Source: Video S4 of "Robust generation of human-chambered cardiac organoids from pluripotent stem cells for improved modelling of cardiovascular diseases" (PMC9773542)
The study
The authors grow three-dimensional "chambered cardiac organoids" from human embryonic stem cells (H7 line) and test whether they can serve as a model of heart disease. From day 28 of culture, organoids are left untreated or given endothelin-1 (EDN1, 50 or 100 ng/ml), used as an inducer of cardiac hypertrophy, for up to three weeks.

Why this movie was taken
It is the untreated control at week 3, to be compared with the two EDN1 doses filmed separately. The organoids come from H7 cells carrying the calcium sensor GCaMP6s (green, brighter when calcium inside the cells rises). It is a single view from a fluorescence microscope with an sCMOS camera; several organoids are in the field. No electrical pacing is described. The methods say recordings lasted 1 min, but the frame interval is not given and no clock is printed. Scale bar 200 µm.

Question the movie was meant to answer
How does the calcium signal behave over time in untreated organoids, and how does it compare between organoids and across each one?

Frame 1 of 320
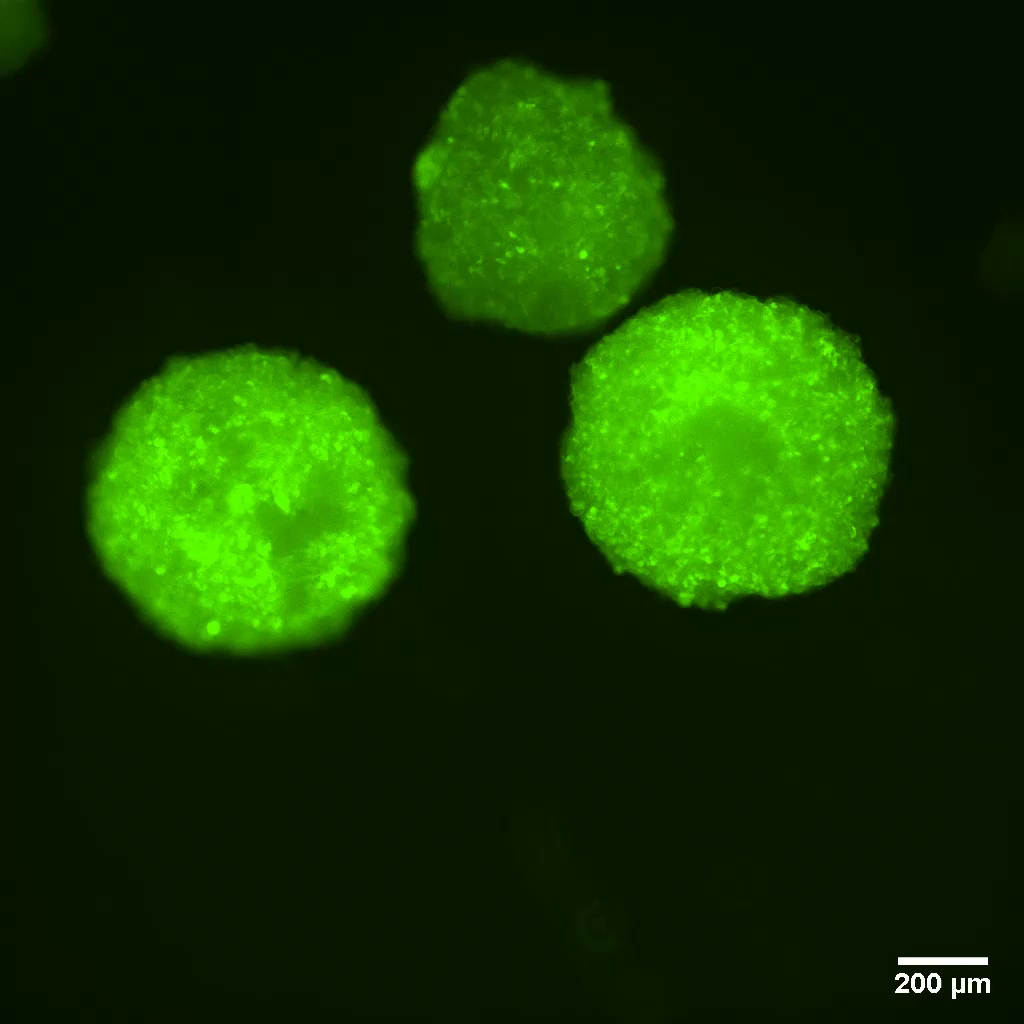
Each organoid is a ball of human heart tissue, about 0.6 to 0.7 mm across, whose cardiomyocytes should form a wall around one or more inner cavities. In stem-cell-derived cardiomyocytes generally, the membrane depolarises spontaneously, L-type channels admit calcium, and ryanodine receptors release more from the sarcoplasmic reticulum. This drives contraction, until SERCA and the sodium-calcium exchanger clear the calcium again. Gap junctions pass excitation from cell to cell, so a well-coupled organoid should flash almost as one. GCaMP6s reports that cycle, but its slow decay smooths it. Without pacing, each organoid must set its own rhythm, giving the baseline against which EDN1 is judged.

Right now two organoids carry a strong GCaMP6s signal, while a third, close beside one of them, is much dimmer with scattered bright cells; only the edge of a fourth reaches into the field. The bright pair may be caught during a calcium transient and the dim one at rest, but differences in sensor expression or cardiomyocyte content would look the same in a single frame. The dimmer patches inside the bright organoids could overlie a cavity or thinner wall, though out-of-focus or weakly expressing tissue is also possible. The bright specks are probably single cells with high calcium or high sensor levels, some perhaps dying. Only change over time will separate these readings.

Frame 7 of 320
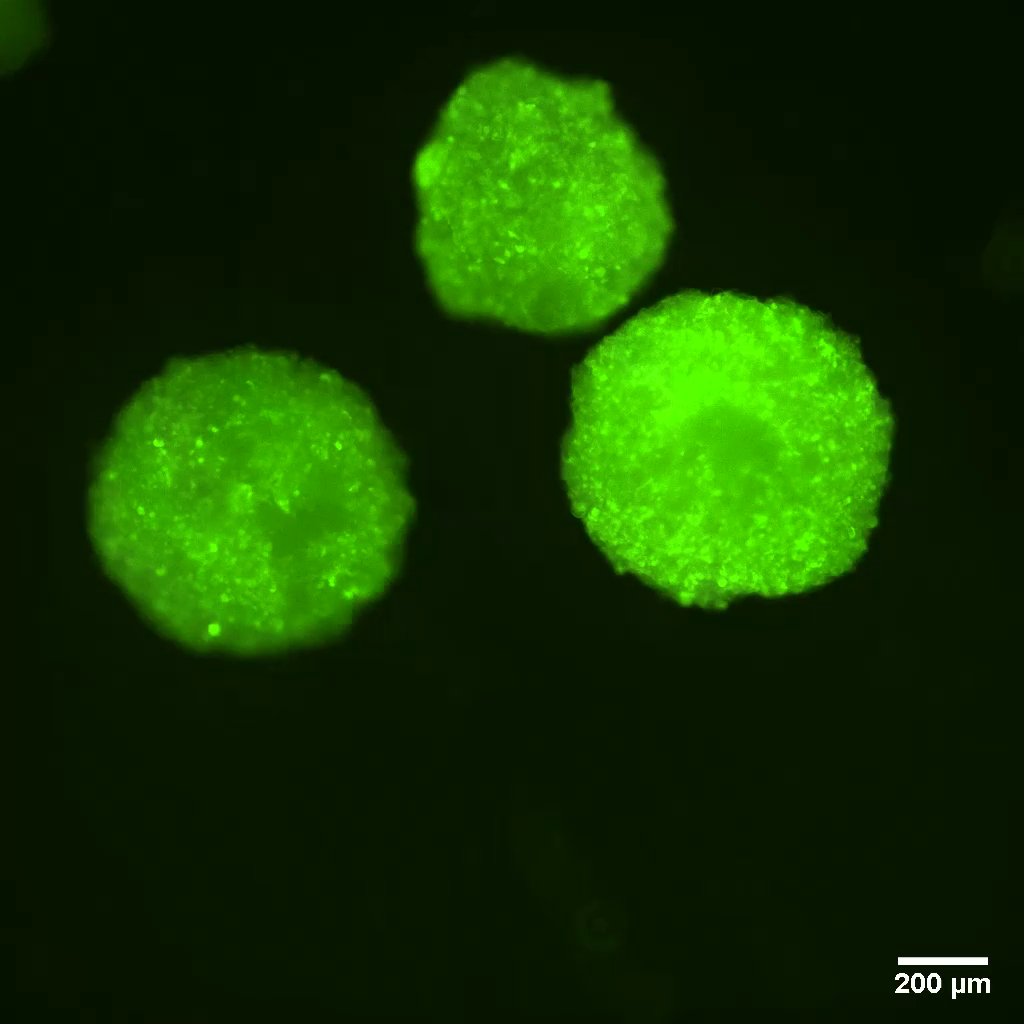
The organoids are running separate calcium cycles, so much of the earlier brightness difference was timing rather than fixed sensor or cardiomyocyte content. The organoid lying apart loses GCaMP6s signal steadily throughout, as expected when SERCA and the sodium-calcium exchanger clear calcium after a transient. Its larger neighbour fades until about frame 4, then climbs into a new transient; the small organoid beside that one stays low until about frame 5, then brightens sharply. Their close onsets could be chance or coupling, which only more beats can test.

Each upstroke involves nearly the whole organoid with no resolvable wavefront, which fits gap-junction-coupled tissue firing faster than the frames sample. The larger neighbour starts its rise from a high level, perhaps because calcium clearance or sensor decay is incomplete, or because it holds more sensor. Specks that persist as the isolated organoid dims are probably cells with steadily high calcium or sensor. Its dark patch also persists, so it reflects local structure or expression rather than beat phase.

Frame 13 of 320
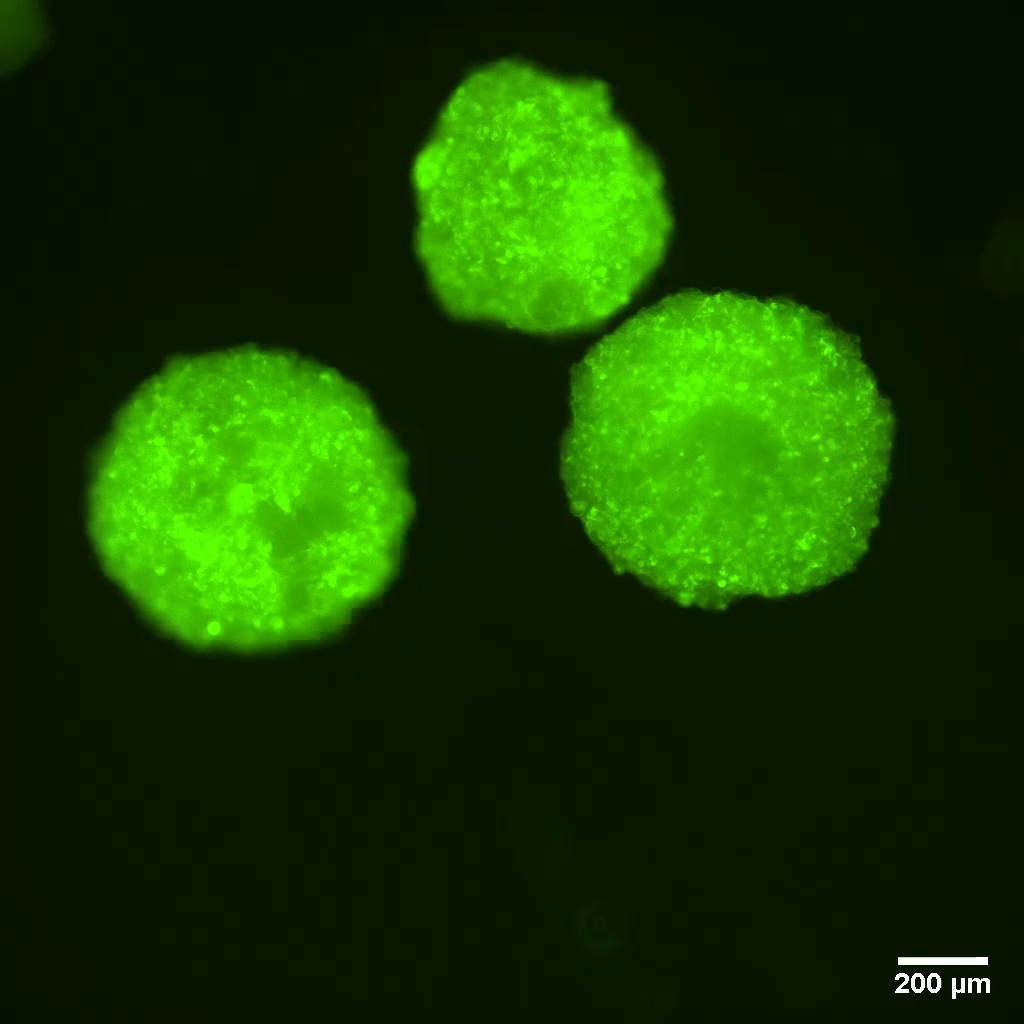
The isolated organoid has now fired its own calcium transient, showing that it too is cycling spontaneously. Its GCaMP6s signal sinks to a low around frames 9 to 10, then climbs steeply from frame 11 across the whole organoid at once. The long fall and short rise fit slow calcium clearance, drawn out by sensor decay, followed by fast channel-driven calcium entry and store release. The gain is largest in tissue around the persistent dark patch, which stays relatively dim, so response size varies locally, probably with cardiomyocyte content, sensor level or depth.

The two close neighbours separate in phase. The larger one peaks around frames 8 to 9 and is well into its decay by frame 13, whereas the small one peaks nearer frame 10 and remains bright, its strongest signal on the flank toward that neighbour. The small organoid is brighter at this point largely because it peaked later: three to four frames after their own peaks, the two have lost similar amounts of signal, so nothing yet shows slower clearance in either. Their close onsets still allow coupling, but one beat cannot establish it.

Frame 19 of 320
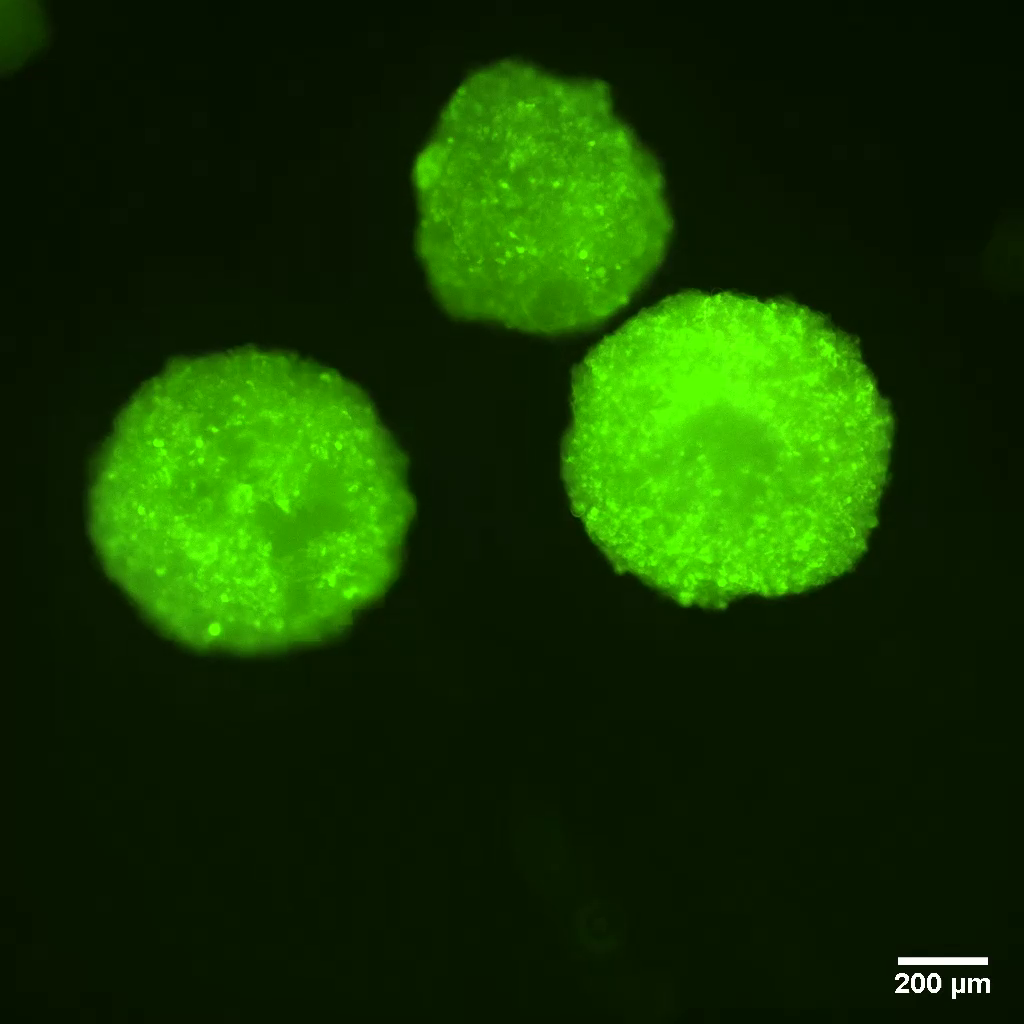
The larger neighbour starts a second spontaneous calcium transient while the small organoid beside it relaxes, so the two do not share a one-to-one rhythm. Its GCaMP6s signal bottoms out around frames 14 to 15, rises across the whole organoid from 16 and is near its peak by 18 to 19. That puts its onsets about 11 frames apart. The small organoid declines throughout and has not fired again, although its previous onset trailed its neighbour's by only about a frame and a half. The earlier near-coincidence was therefore probably chance between independent pacemakers, though intermittent coupling is not excluded.

The isolated organoid peaks around frames 14 to 15 and then decays, again falling more slowly than it rose. In the larger neighbour, tissue between the dim centre and the margin facing the small organoid is brightest both before and during the beat, but it gains no more signal than the rest. It therefore probably holds thicker tissue or more sensor rather than a stronger calcium response or a pacemaker, though the display is close to its ceiling there and could hide some of the rise.

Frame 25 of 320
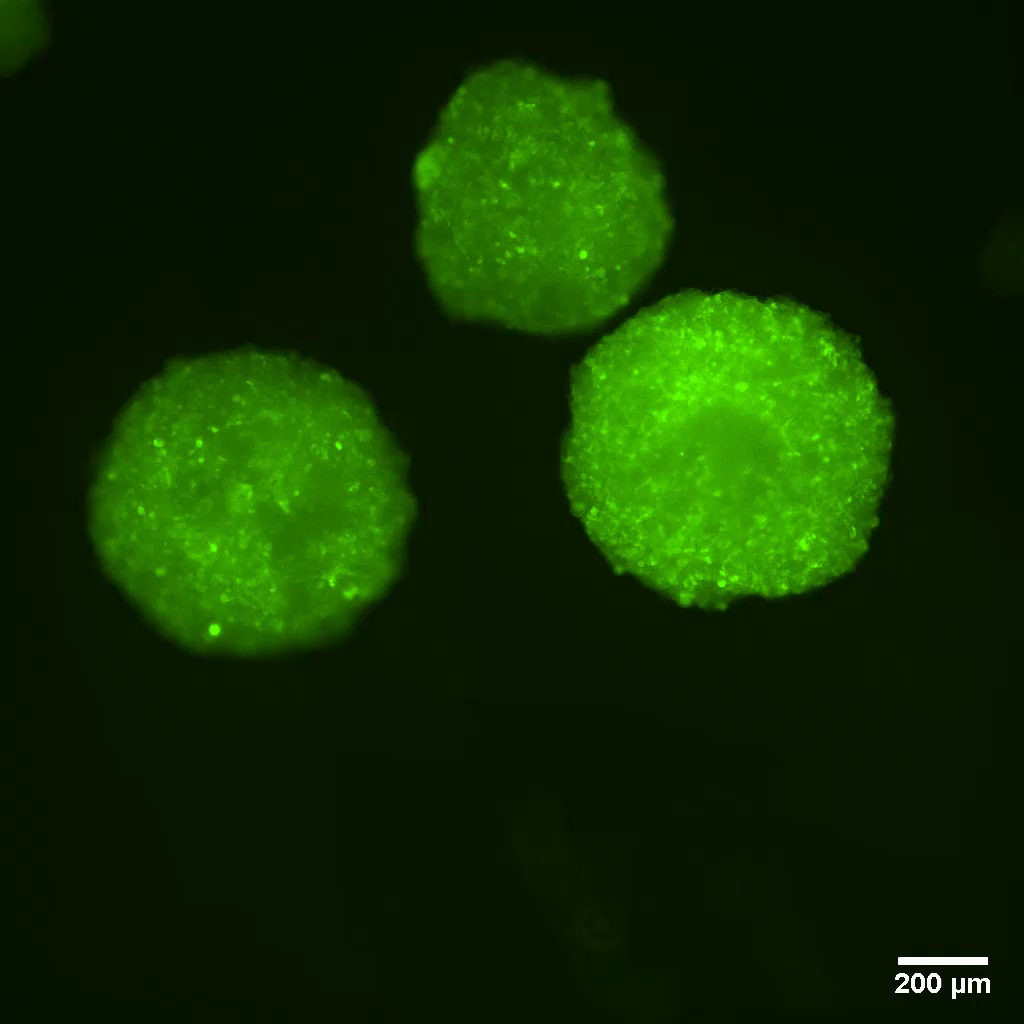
All three organoids are now in calcium decay together, each left over from a different beat, and no new transient begins. The larger neighbour's second transient crests around frames 19 to 20, then GCaMP6s dims across the whole organoid. It still ends brighter than the others, being earlier in its decay, perhaps with more sensor or less time between beats to clear calcium. Part of the last frame's drop is an encoding step shared with the empty background, so it should not be read as faster clearance.

The small organoid keeps relaxing right through its neighbour's second beat, so that beat did not capture it, weakening the case for coupling. About 19 frames have passed since its last onset and 14 since the isolated organoid's, against 11 between the larger neighbour's two, so untreated organoids already differ in intrinsic rate.

In the isolated organoid, the dark patch, about 0.14 mm across, loses less signal than its surround in absolute terms but nearly the same fraction of it. That is what light scattered from beating tissue above, below or beside it would give, so the patch probably holds few active, sensor-bearing cardiomyocytes in focus. A bright spot near the organoid's margin sits at the display ceiling, so whether that cell follows the beat cannot be judged.

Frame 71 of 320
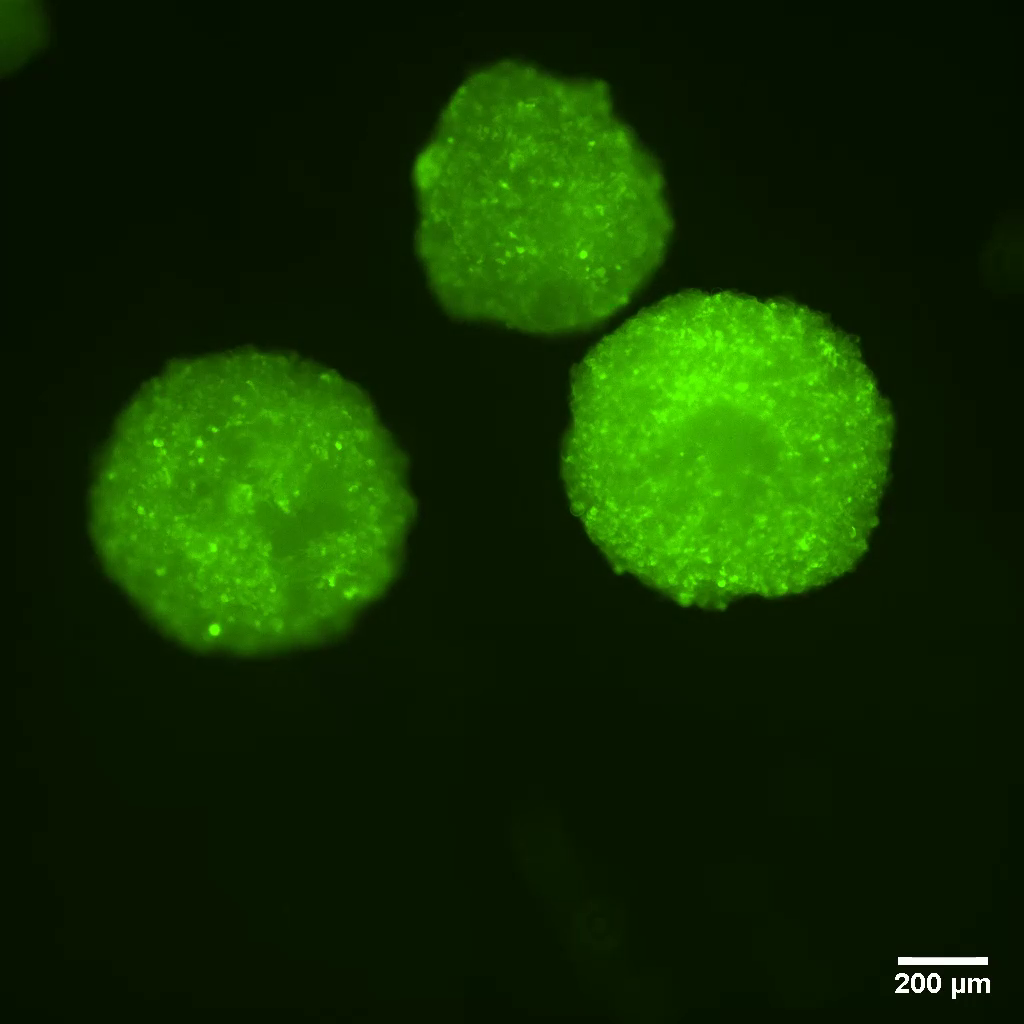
The organoids keep separate rhythms, and the larger neighbour shows its first long pause. It fires near frames 28 and 38, waits about 14 frames instead of 11 until 53, then returns to about 11 by 63. During the pause GCaMP6s falls further than between the earlier beats, so clearance and sensor decay had not finished at the faster rate. The pause probably reflects variable pacemaker depolarisation. The isolated organoid peaks near 31, 47 and 62, a cycle of about 16.

The small organoid fires near 31 and again near 55, each time about 24 frames after its last onset, and fades through its neighbour's intervening beats. Its interval is roughly twice its neighbour's and it again fires two to three frames after that neighbour, so 2:1 capture, with alternate beats failing while the small organoid is refractory, has to be considered. Yet its intervals hardly differ while the neighbour's matching two-beat spans go from about 22 to 25 frames. A captured organoid should have followed that change, so two unrelated pacemakers with a near 2:1 ratio fit better.

The brightest flank and the isolated organoid's dark patch recur, supporting fixed local differences. Transients remain similarly strong, so these beats show no obvious rundown or bleaching.

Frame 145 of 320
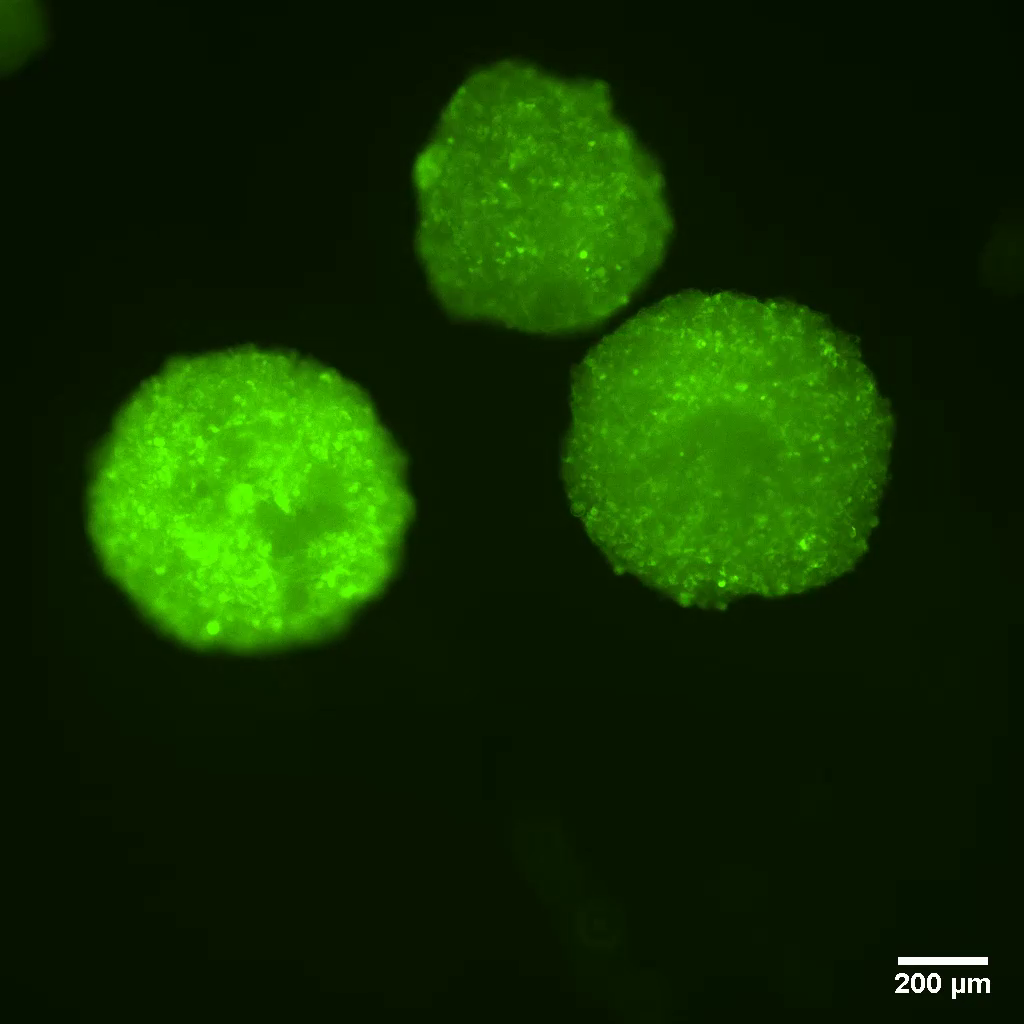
The three organoids still beat spontaneously, and the close pair drifts steadily out of step, as unlinked pacemakers would. The larger neighbour fires about every 11 frames from 75 to 131, while the small organoid keeps to about 24. The delay from the neighbour's beat to the small one's therefore grows from about 4 frames near 79 to 6 near 103. Near 128 the small organoid fires while its neighbour is still relaxing, about 3 frames before that neighbour's next beat. A fixed capture delay would not grow like this, although weak or intermittent coupling remains possible.

The larger neighbour then pauses: at 145 it is at its dimmest so far with no new upstroke, 14 frames after its last. The delay lets calcium clearance and sensor decay go further than at any earlier trough, which shows that its steady 11-frame beating had been leaving calcium, or sensor signal, uncleared. Slower or failed pacemaker firing is a likely cause, but nothing here reports voltage. The isolated organoid fires near 76, 92, 109, 125 and 142, a cycle of 16 to 17 frames.

The same strong and weak regions recur at similar peak signal, so there is still no obvious rundown or bleaching.

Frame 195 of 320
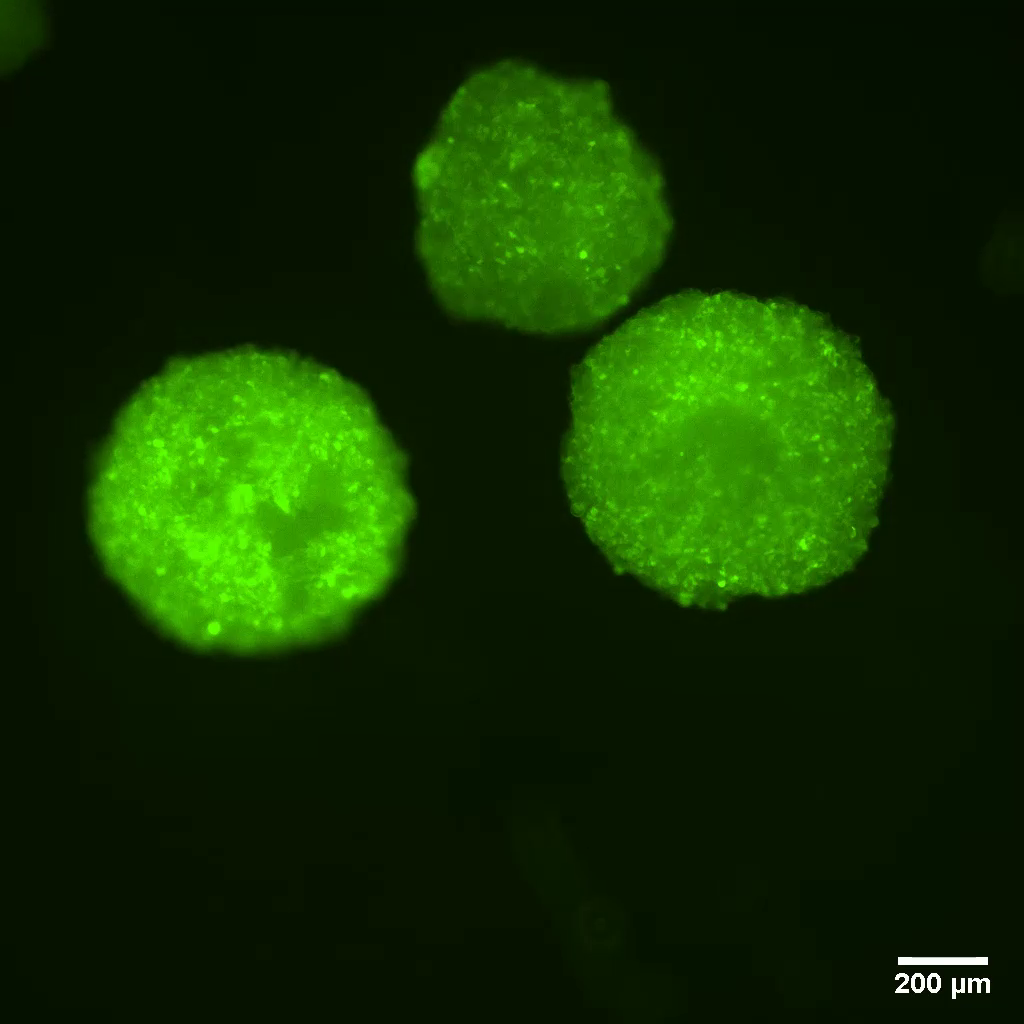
The three organoids are still beating on their own, and the larger neighbour recovers from its long pause. It fires near frame 148, 17 frames after its last beat, then near 162, 173 and 184, so its interval shortens from 17 through 14 back to 11. As the rate picks up, its GCaMP6s troughs and peaks both climb again. Each beat starts before the last has cleared, so calcium or slow sensor signal stacks up; the beat after the pause peaks lower but makes a larger rise from its deeper trough. The lower peak is thus a rate effect rather than rundown. The isolated organoid peaks near 161, 177 and 193, keeping a cycle of about 16.

The small organoid fires near 152 and 177, about 24 to 25 frames apart as before, then relaxes through its neighbour's next beat. It again follows that neighbour, by about 4 frames both times, but only because the neighbour's long intervals put the order back; the small organoid did not change its timing. The flank facing the neighbour shows no lead in the upstroke, giving no sign that excitation enters there.

The same strong flank and dark patch recur, indicating stable differences in tissue composition, depth or sensor content.

